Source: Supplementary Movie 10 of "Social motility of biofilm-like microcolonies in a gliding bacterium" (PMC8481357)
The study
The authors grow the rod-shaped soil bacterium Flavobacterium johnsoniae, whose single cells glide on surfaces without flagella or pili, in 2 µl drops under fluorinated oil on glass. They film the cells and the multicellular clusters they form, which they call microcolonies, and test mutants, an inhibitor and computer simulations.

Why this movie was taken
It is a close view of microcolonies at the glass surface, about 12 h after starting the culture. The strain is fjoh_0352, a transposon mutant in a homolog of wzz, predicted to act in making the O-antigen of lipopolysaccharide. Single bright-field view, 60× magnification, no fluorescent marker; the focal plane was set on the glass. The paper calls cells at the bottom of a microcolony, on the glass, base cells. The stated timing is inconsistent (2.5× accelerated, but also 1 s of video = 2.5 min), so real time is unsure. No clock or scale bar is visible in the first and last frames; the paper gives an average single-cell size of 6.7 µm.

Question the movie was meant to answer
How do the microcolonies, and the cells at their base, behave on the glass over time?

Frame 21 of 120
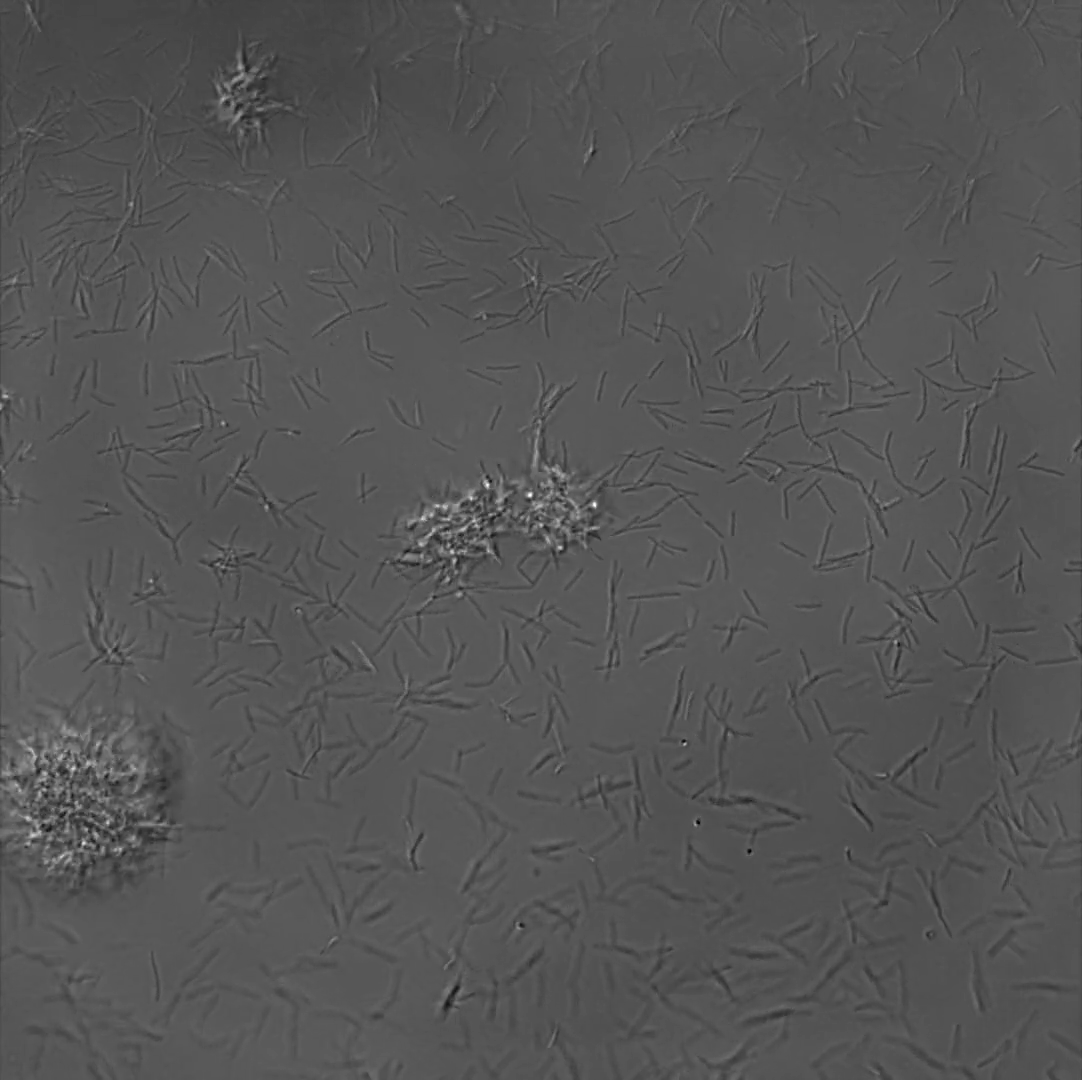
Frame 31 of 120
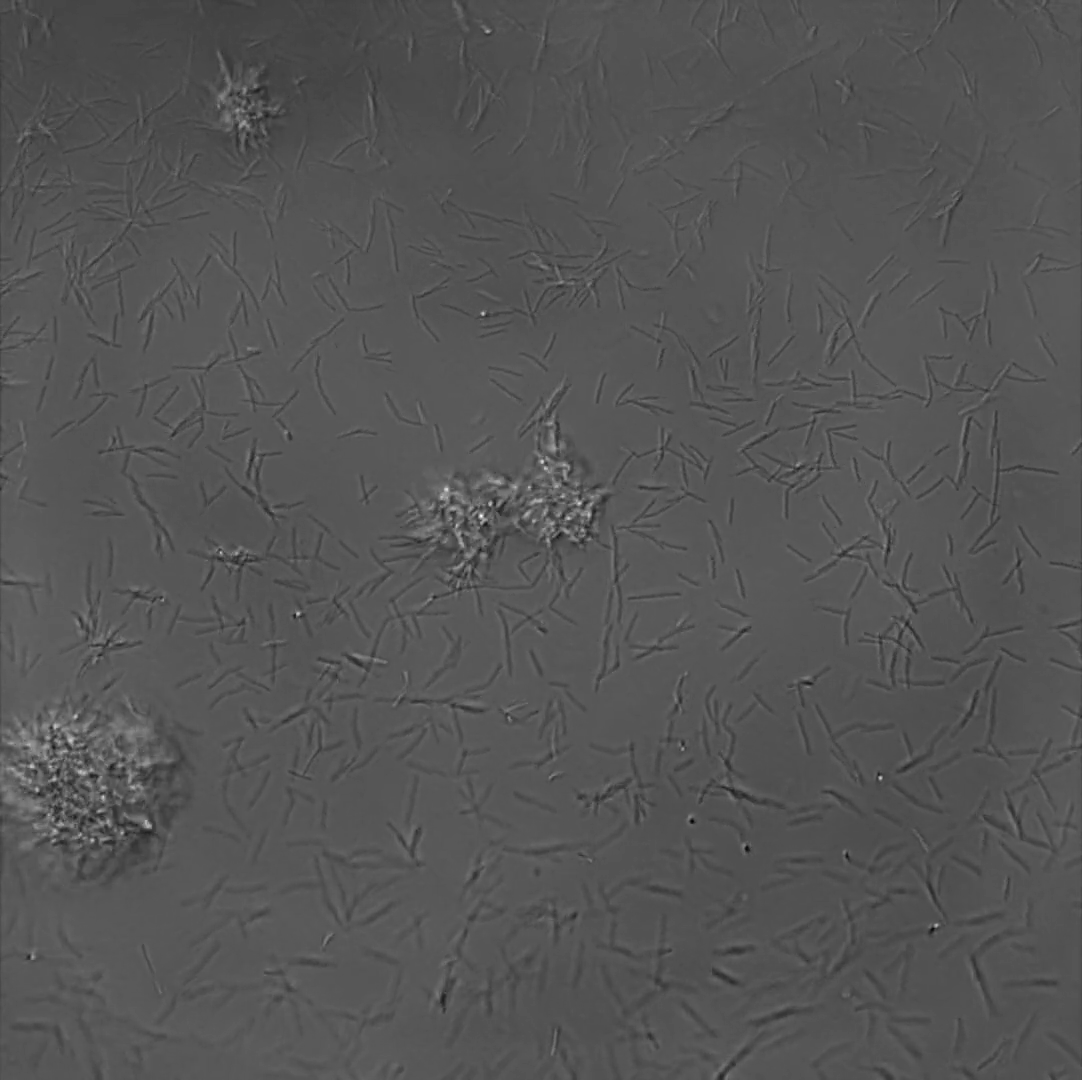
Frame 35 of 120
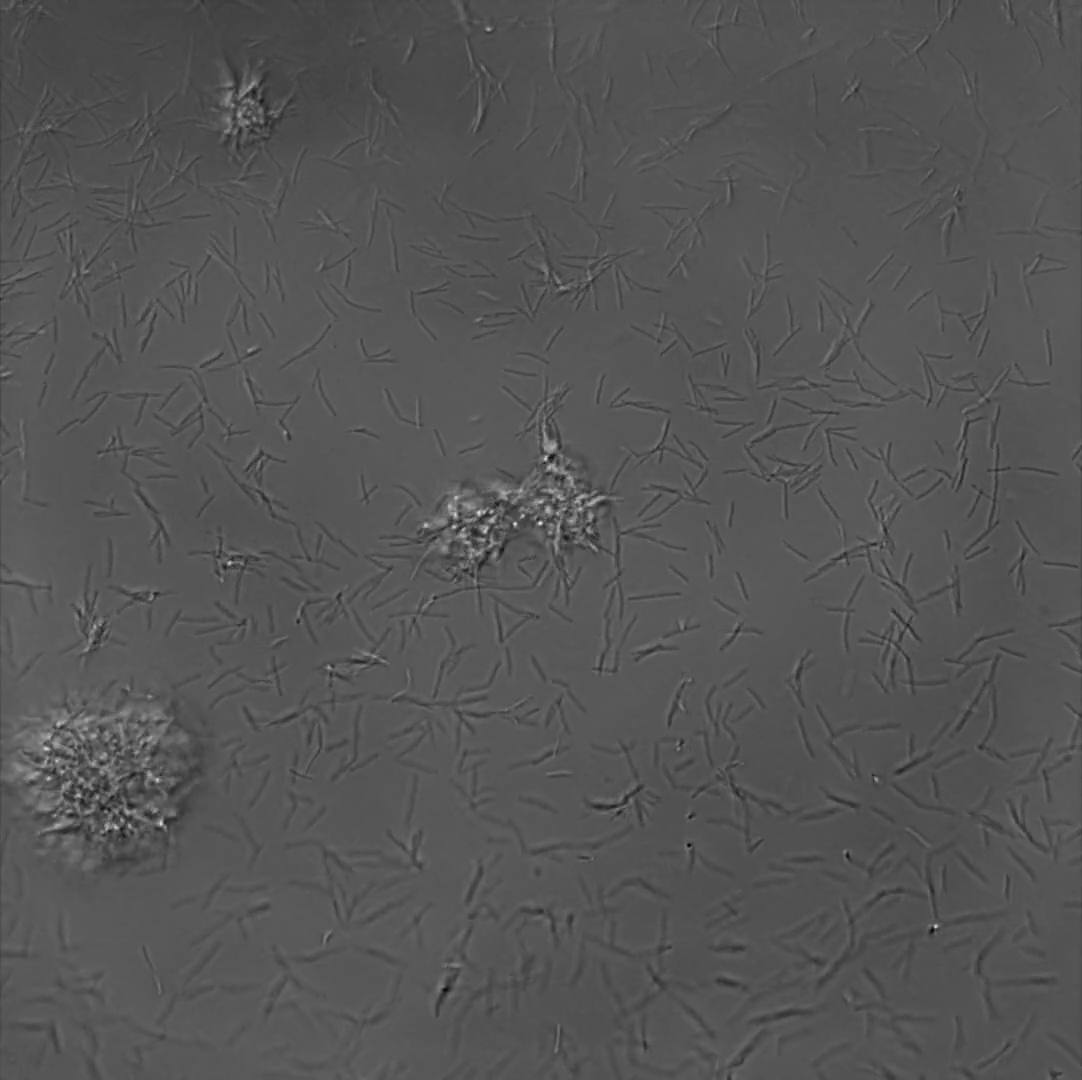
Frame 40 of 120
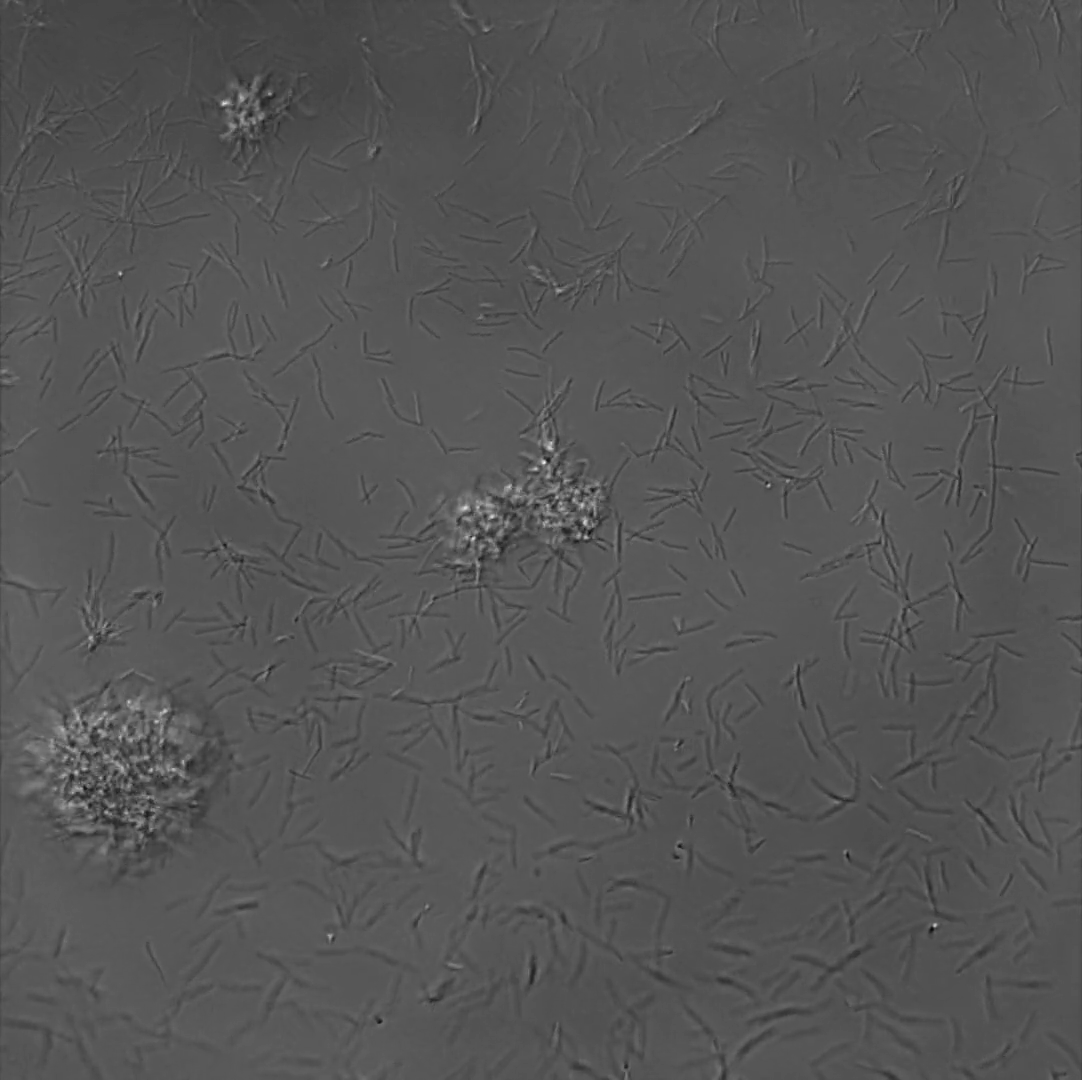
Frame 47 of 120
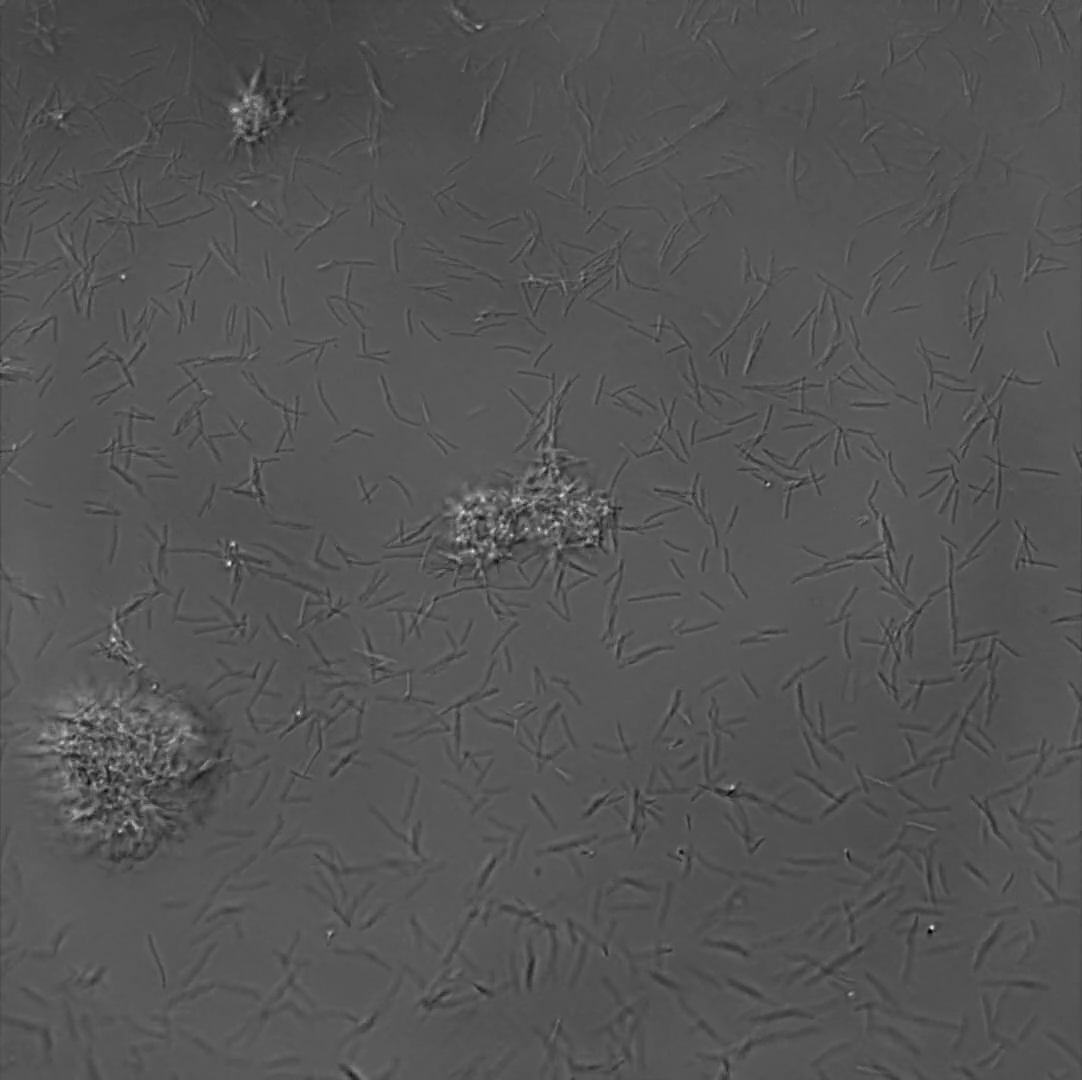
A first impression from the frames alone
Separate microcolonies seem to share a direction along one axis while single rods stay put. By eye, all three masses shift away from the near field edge between about frames 21 and 57. All three shift back toward it between about frames 99 and 120. Along the other axis they do not agree: the largest and the small cluster move oppositely for much of the movie. The notes rejected flow or drift because single rods hold position. That excludes stage drift, but not weak flow in the drop: tall clusters extend into the fluid and feel more drag than rods lying on glass. The alternatives are a shared cue (for example an oxygen or nutrient gradient), mechanical coupling through rod chains, or chance, since there are only three objects and few reversals. The shifts are about a cell length or less and include shape change, so this is suggestive only. It matters because it bears on whether base cells alone drive the motion.

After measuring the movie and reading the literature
Three bacterial clumps shift together once; cause untested
In one movie, three separate clumps of gliding bacteria shift the same way along one direction and later shift back, but they disagree in between, and clumps in three other untreated movies do not move together at the 5-minute steps we could check, so coincidence is the simplest reading though not proven.

The test that would settle cause, tracers at cluster height or many clusters filmed at short intervals, cannot be run on these files. What follows is limited to three masses in one movie.

Flavobacterium johnsoniae microcolonies crawl over glass and fuse. If separate ones moved in step, something beyond each one's own base cells would be acting.

The displacement is real. Between frames 21 and 57, 3 of 3 masses move away from the left edge, by 40, 30 and 16 pixels; between 99 and 120, 3 of 3 move back by sign, clearly in 2 of 3. Rods drift by under 3 pixels, so the stage did not move.

A lasting shared direction is not shown. The masses disagree before frame 21 and between 57 and 99. All three agree in 6 of 19 blocks, with 4.75 expected. Unsmoothed velocities are uncorrelated (0.02). The small mass lags the largest by about 10 frames, and in y they are opposed.

Some measurements go the other way. Smoothed x correlations reach 0.3-0.6 and beat time-shifted tracks even after allowing for the choice of axis (p 0.005-0.047, both trackers); averaged over all directions they do not (0.08-0.23). With about one excursion these p values are fragile (inference), but they prevent a flat refutation.

In other movies, 0 of 3 without uncoupler show positive correlation between neighbours: Movie 7, Movie 4 and wild-type Movie 1, although an injected shared motion reads 0.18-0.22. Movie 8, with the uncoupler, keeps a weak late correlation, 0.07 (0.015-0.13) at 90-150 pixels after removing each frame's common shift. That is not all registration error, and its cause is unknown. Frames there are 5 minutes apart, linking errors could dilute a signal, and the injected control does not test linking.

The paper calls direction apparently random and simulates it so. Figs 1-4 were opened; none plots joint motion. The peer review file could not be read. Neisseria modelling likewise assumes independent walkers.

Seen: one loosely concordant out-and-back swing, not drift. Inferred: chance alignment of independent wandering, about 65%. Untested: flow (about 15%), chain coupling of two masses, shared cue. This is a displacement, not an established shared behaviour.

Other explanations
(1) Weak transient or non-uniform flow, about 15%. Seen: tall masses move while flat rods do not; by eye the halo of the largest mass leads at frame 31 (not measured; rolling would look alike). In Movie 8, where clusters slow to about 1 px rms per step, late correlation is 0.089 (CI 0.02-0.15) at 40-90 px and 0.114 (0.06-0.17) at 90-150 px. Removing each frame's median leaves 0.051 (-0.01 to 0.11) and 0.071 (0.015-0.13), so registration error does not account for all of it. Drop flow, or local settling or spreading, could. Against: lag, opposed y, disagreement in two of four windows, three null movies. No tracer test is possible.
(2) Mechanical coupling by rod chains, about 8%, largest-pair only. Chains extend toward the largest mass at frames 66-99; no complete bridge is seen. No force or ablation test. Would not move the small mass.
(3) Shared chemical cue, about 6%. Untested; no gradient measured.
(4) Measurement artefact, about 6%. Border clipping and merging alter sizes of shifts; signs survive two trackers. Six abrupt steps (frames 11, 31, 53, 72, 95, 117) may be time gaps; rods do not jump then.

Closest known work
Nearest: PMC8481357 (source, opened). Same clusters, active motion and merging, direction described as random. Left over here: one pairwise velocity test of this movie, with a loosely concordant swing; not established as a new behaviour.
PMC4565587 (Neisseria gonorrhoeae, opened by keyword): clusters modelled as independent active random walkers that merge; same null picture, different organism and motor (pili).
PMC10936215 (F. johnsoniae zorbs, opened by keyword): same structures and mutants; no shared-direction test in the passages read.
PMC9682619 (flow in evaporating droplets, search result only): flow drags suspended material; not under oil.
Four searches showed no paper on shared direction among separate gliding microcolonies; limited.

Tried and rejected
Stage drift: rejected. Whole-field phase correlation: dominated by the clusters, not used. Tracker artefact: second tracker keeps signs. Axis chosen after the fact: does not by itself remove the smoothed signal. Registration error as the full explanation of Movie 8: not upheld. Rod mean velocity against cluster x velocity: r 0.27, 0.03, -0.07; against y: 0.29, 0.47, 0.03, the pair's y value unexplained and untested. In Movie 4 at 150-300 px the correlation is slightly negative (-0.03 raw), opposite to shared motion. Without the 12 px cap, the first Movie 7 block gave 0.046 on 62 links. Real time per frame not settled. A check failed; a check returned nothing and was replaced by a check.

